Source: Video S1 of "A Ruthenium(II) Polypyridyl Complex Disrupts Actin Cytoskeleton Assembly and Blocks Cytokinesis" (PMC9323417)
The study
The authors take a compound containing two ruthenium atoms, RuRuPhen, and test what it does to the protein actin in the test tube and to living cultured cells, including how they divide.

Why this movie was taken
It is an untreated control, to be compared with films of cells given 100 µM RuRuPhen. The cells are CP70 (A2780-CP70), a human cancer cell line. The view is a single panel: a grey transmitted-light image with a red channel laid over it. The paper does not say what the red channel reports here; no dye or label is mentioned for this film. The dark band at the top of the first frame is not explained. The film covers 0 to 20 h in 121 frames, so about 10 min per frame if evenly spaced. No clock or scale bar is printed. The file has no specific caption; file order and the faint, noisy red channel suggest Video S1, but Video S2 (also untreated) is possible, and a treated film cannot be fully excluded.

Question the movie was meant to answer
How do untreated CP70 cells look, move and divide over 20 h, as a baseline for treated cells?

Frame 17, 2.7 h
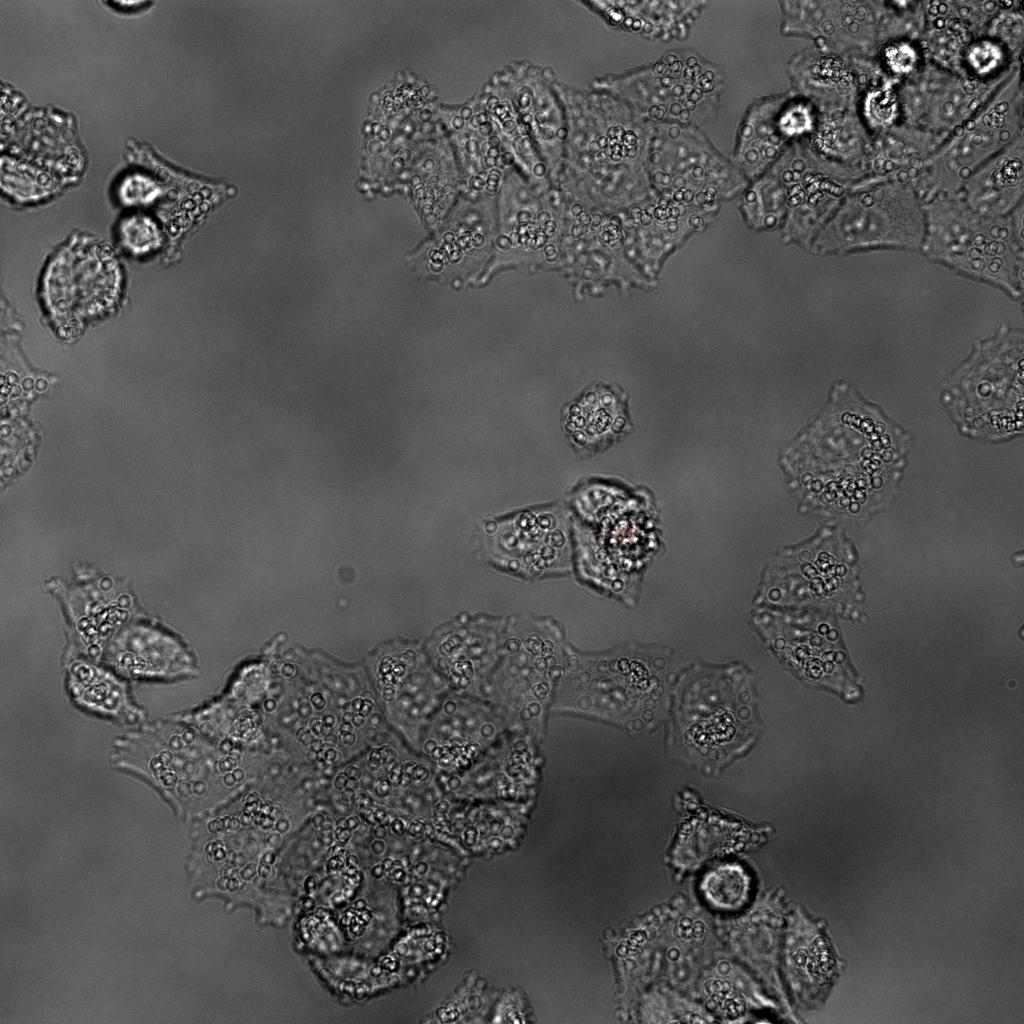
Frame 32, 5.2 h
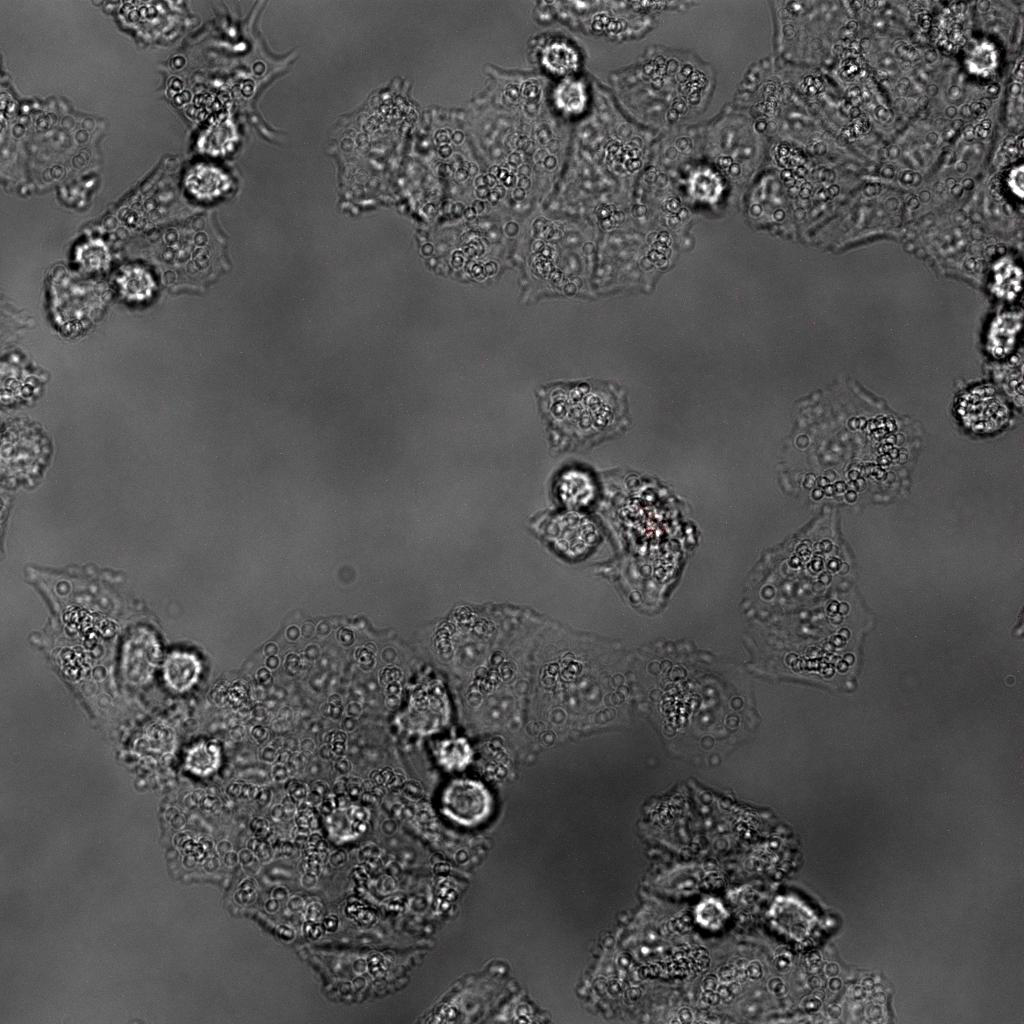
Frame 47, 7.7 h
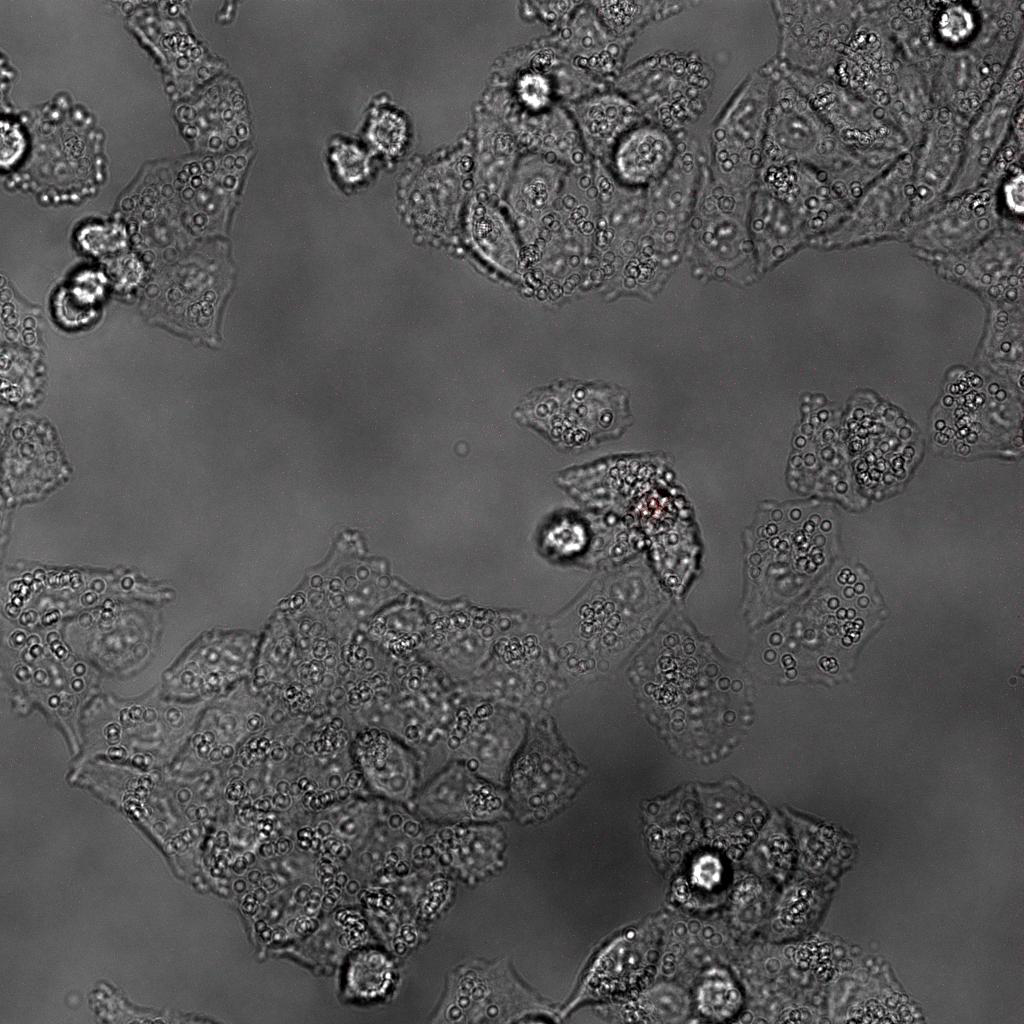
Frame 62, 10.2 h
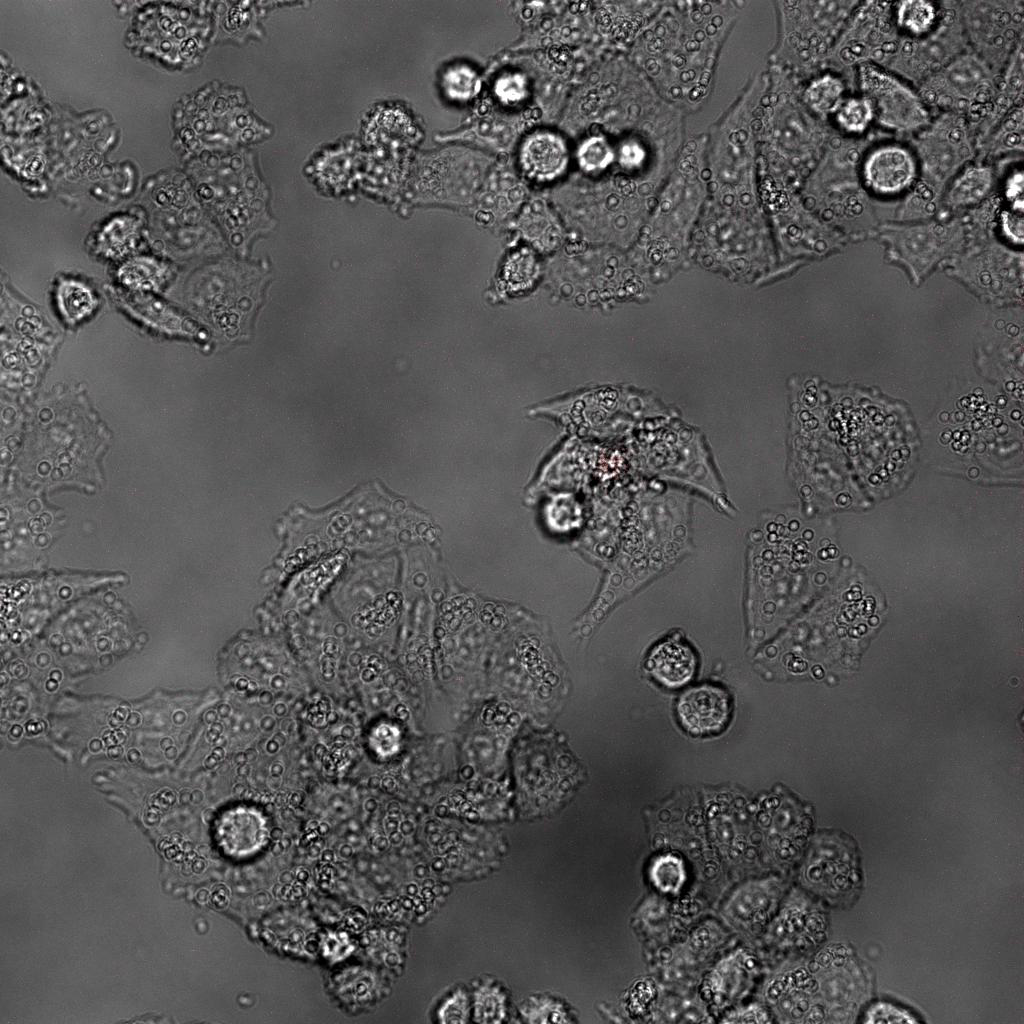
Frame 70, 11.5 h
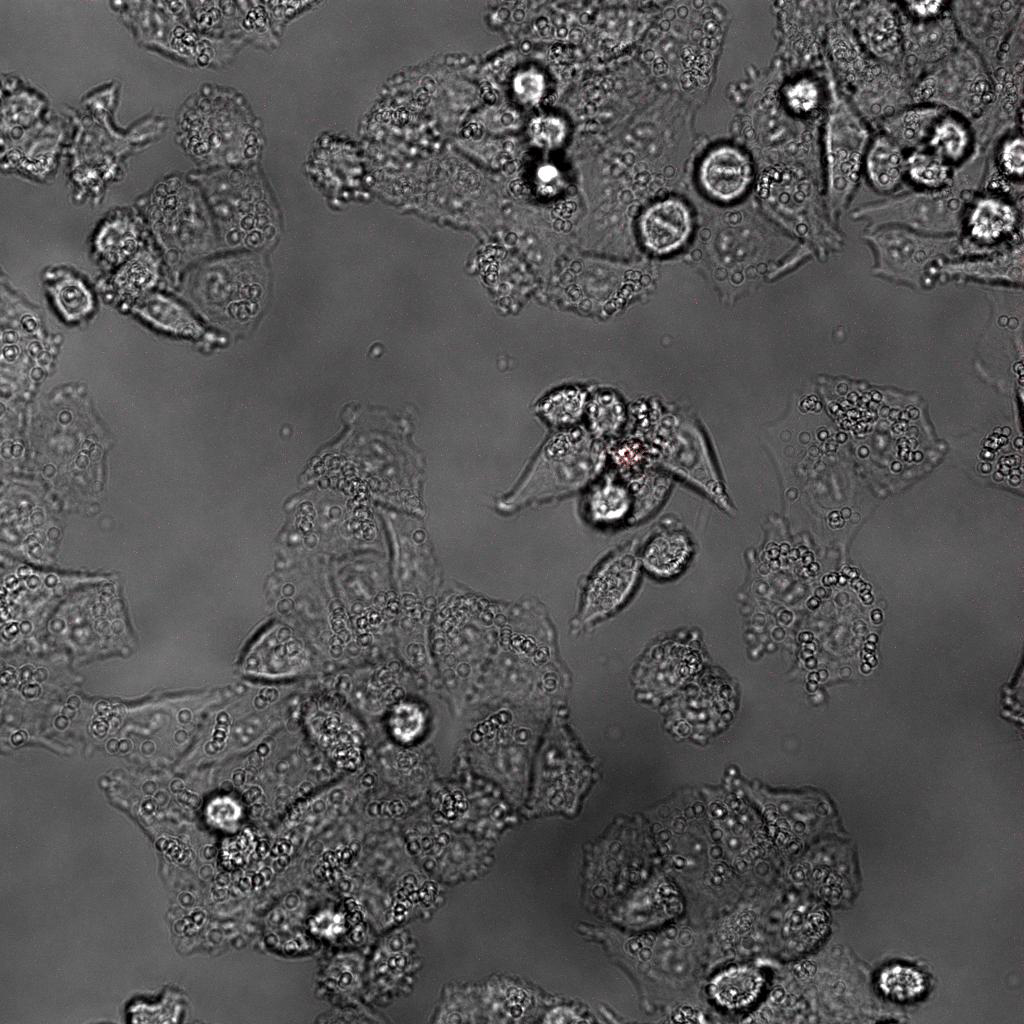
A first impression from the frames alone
One isolated lineage suggests a cell cycle of only about 11 h, with both sisters dividing together. The notes say crowding hid cycle length, but this family stays nearly alone. The spiky cell is a sphere with a bar at 1.0 h and two cells by 1.2 h. Two flat cells then occupy that spot in every sampled frame (1.7, 3.3, 5.2, 8.5, 10.8, 11.5 h). Both round by about 12.2 h and are four cells by 12.5 h. If no cell was exchanged, birth to next division is about 11 h and the sisters differ by ten minutes or so. The single small cell above the clumps fits too: it is seen undivided from 0.2 h and divides by about 11 h. From general knowledge, human carcinoma cultures usually double more slowly than this, so the interval deserves checking. Alternatives are a wrong time base (10 min per frame is assumed) or cell replacement between sampled frames.

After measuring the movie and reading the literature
Some cancer cells redivide after about 11 hours
In a film of human ovarian cancer cells, 14 of 14 cells that could be followed from birth (seven families) divided again about 9 to 13 hours later if frames are 10 minutes apart, and in six of the seven families the two sisters divided within half an hour of each other.

Three checks limit this result. The frame interval could not be confirmed, the whole-film cell count failed because of crowding, and the paper's growth curve is slower than the tracked cells.

The first reader's central observation holds. A spiky isolated cell rounds at frame 6, shows a metaphase bar at 7 and is two cells at 8. I looked at every frame from 17 to 76. The two daughters stay in contact; I saw no cell enter, leave or be exchanged. One rounds at frame 73, both are round at 74-75 and both have split at 76: 68 frames each, or 11.3 h at 10 min per frame. A dark-pixel count peaks only around these two events, and the film has little drift and no splices.

The family is not unusual in this film. Six further families born by frame 42 could be followed by eye. All 14 of 14 cells redivided after 9.0-12.7 h, mean 10.8 h. At least five other early divisions were not followed, one possible pair would be slower (74-77 frames), and one daughter stayed a bright sphere for some 40 frames.

Six of seven sister pairs differed by three frames or fewer, but one differed by 17. Re-pairing at random gives p=0.03 for the mean difference and 0.11 for the median. Four of the seven families all divided at frames 75-79 although born at 8 to 16, so shared timing across families may explain part of the agreement. Sister similarity is only modestly supported here.

Are these real hours? The legends say 0-20 h, which over 121 frames means 10 min, and Fig. 5a uses 10 min panels with a similar round phase. That is indirect: I matched no panel to a frame, and the imaging paragraph states no interval. The growth curve rises about 2.4-fold in 24 h, a net doubling near 19 h by my calculation. Death, lag, saturation, unfollowed slow cells or a longer interval could each explain the gap; none was tested. I put 65% on about 11 h for these 14 cells and 25% on that being the culture mean.

No other movie repeats it: one is too crowded and two look treated. One isolated pair in a treated-looking film had not redivided after 83 frames.

I found no lineage times in the paper. Similar sister cycle lengths are known; the nearest opened paper reports 19.7 h cycles and sister r=0.85 in leukaemia cells. What is left as new is only this short value in one film.

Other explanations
1. Wrong time base (true interval nearer 15-20 min). For: no clock or metadata, paper's net doubling near 19 h, cycle fast for a human carcinoma line. Against: '0-20 h' legend and 10 min figure labels. Rounding of 2-4 frames fits 10 min but also 18 min (36-72 min), so it does not decide. About 30%.
2. Cell replacement. Not seen in the main pair over consecutive frames; possible in the left-edge and red-clump families. About 3% for the main pair.
3. Selection of fast or healthy families. Families were chosen for early birth (frame 42 or before) and traceability; 14 of 14 redivided with at least 79 frames of follow-up available, so truncation alone does not give the short values. But at least five early divisions and persistently round cells were not followed. About 50% that the sample is faster than the culture.
4. Shared timing across families rather than sister-specific timing. For: four of seven families (births 8, 9.5, 13, 16; 8 of 14 cells) all divide at frames 75-79 whatever their birth frame, so their sister agreement is weak evidence of family-specific timing. Against: the other three families divide at 82-118. About 30% contribution.
5. Chance sister agreement: one of seven pairs differs by 17 frames and p runs from 0.03 to 0.11. About 15%.

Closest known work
Nearest opened: PMC6303304 (passages): MOLM-13 leukaemia cells, cycle 19.7 +/- 2.6 h, sister difference 2.3 +/- 2.7 h, sister r=0.85. Same: sister similarity by label-free time-lapse. Differs: cell type and a cycle nearly twice as long.
PMC6299096 (passages): untreated colon cancer lineages, sister intermitotic correlation 0.73. Same: sister correlation before drug. Differs: cell line.
Left as new: only the value itself, about 9-13 h in 14 CP70 cells of one film, dependent on the frame interval.
PMC2661041 (passages): A2780 and CP70 drug sensitivity, no doubling time found. PMC2150188 and PMC6427839: no match for doubling time. PMC4329009: A2780cis tumour growth only. PMC6039982 (not opened, listing): A549 pedigree correlations.
No paper with single-cell A2780/CP70 cycle times appeared in the searches; that is absence from these searches only.

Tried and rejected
Cell swap in the main pair: not seen in consecutive frames. Drift, splices or duplicated frames: none found. General sister synchrony: rejected as a rule, since the upper-right sisters differ by 17 frames, 2.8 h. Fixing the time base by matching Fig. 5a by eye to the main movie and other4: no match found. Counting all cells at the end: too crowded. Repeat in other movies: other4 too crowded, other2/other3 look treated.

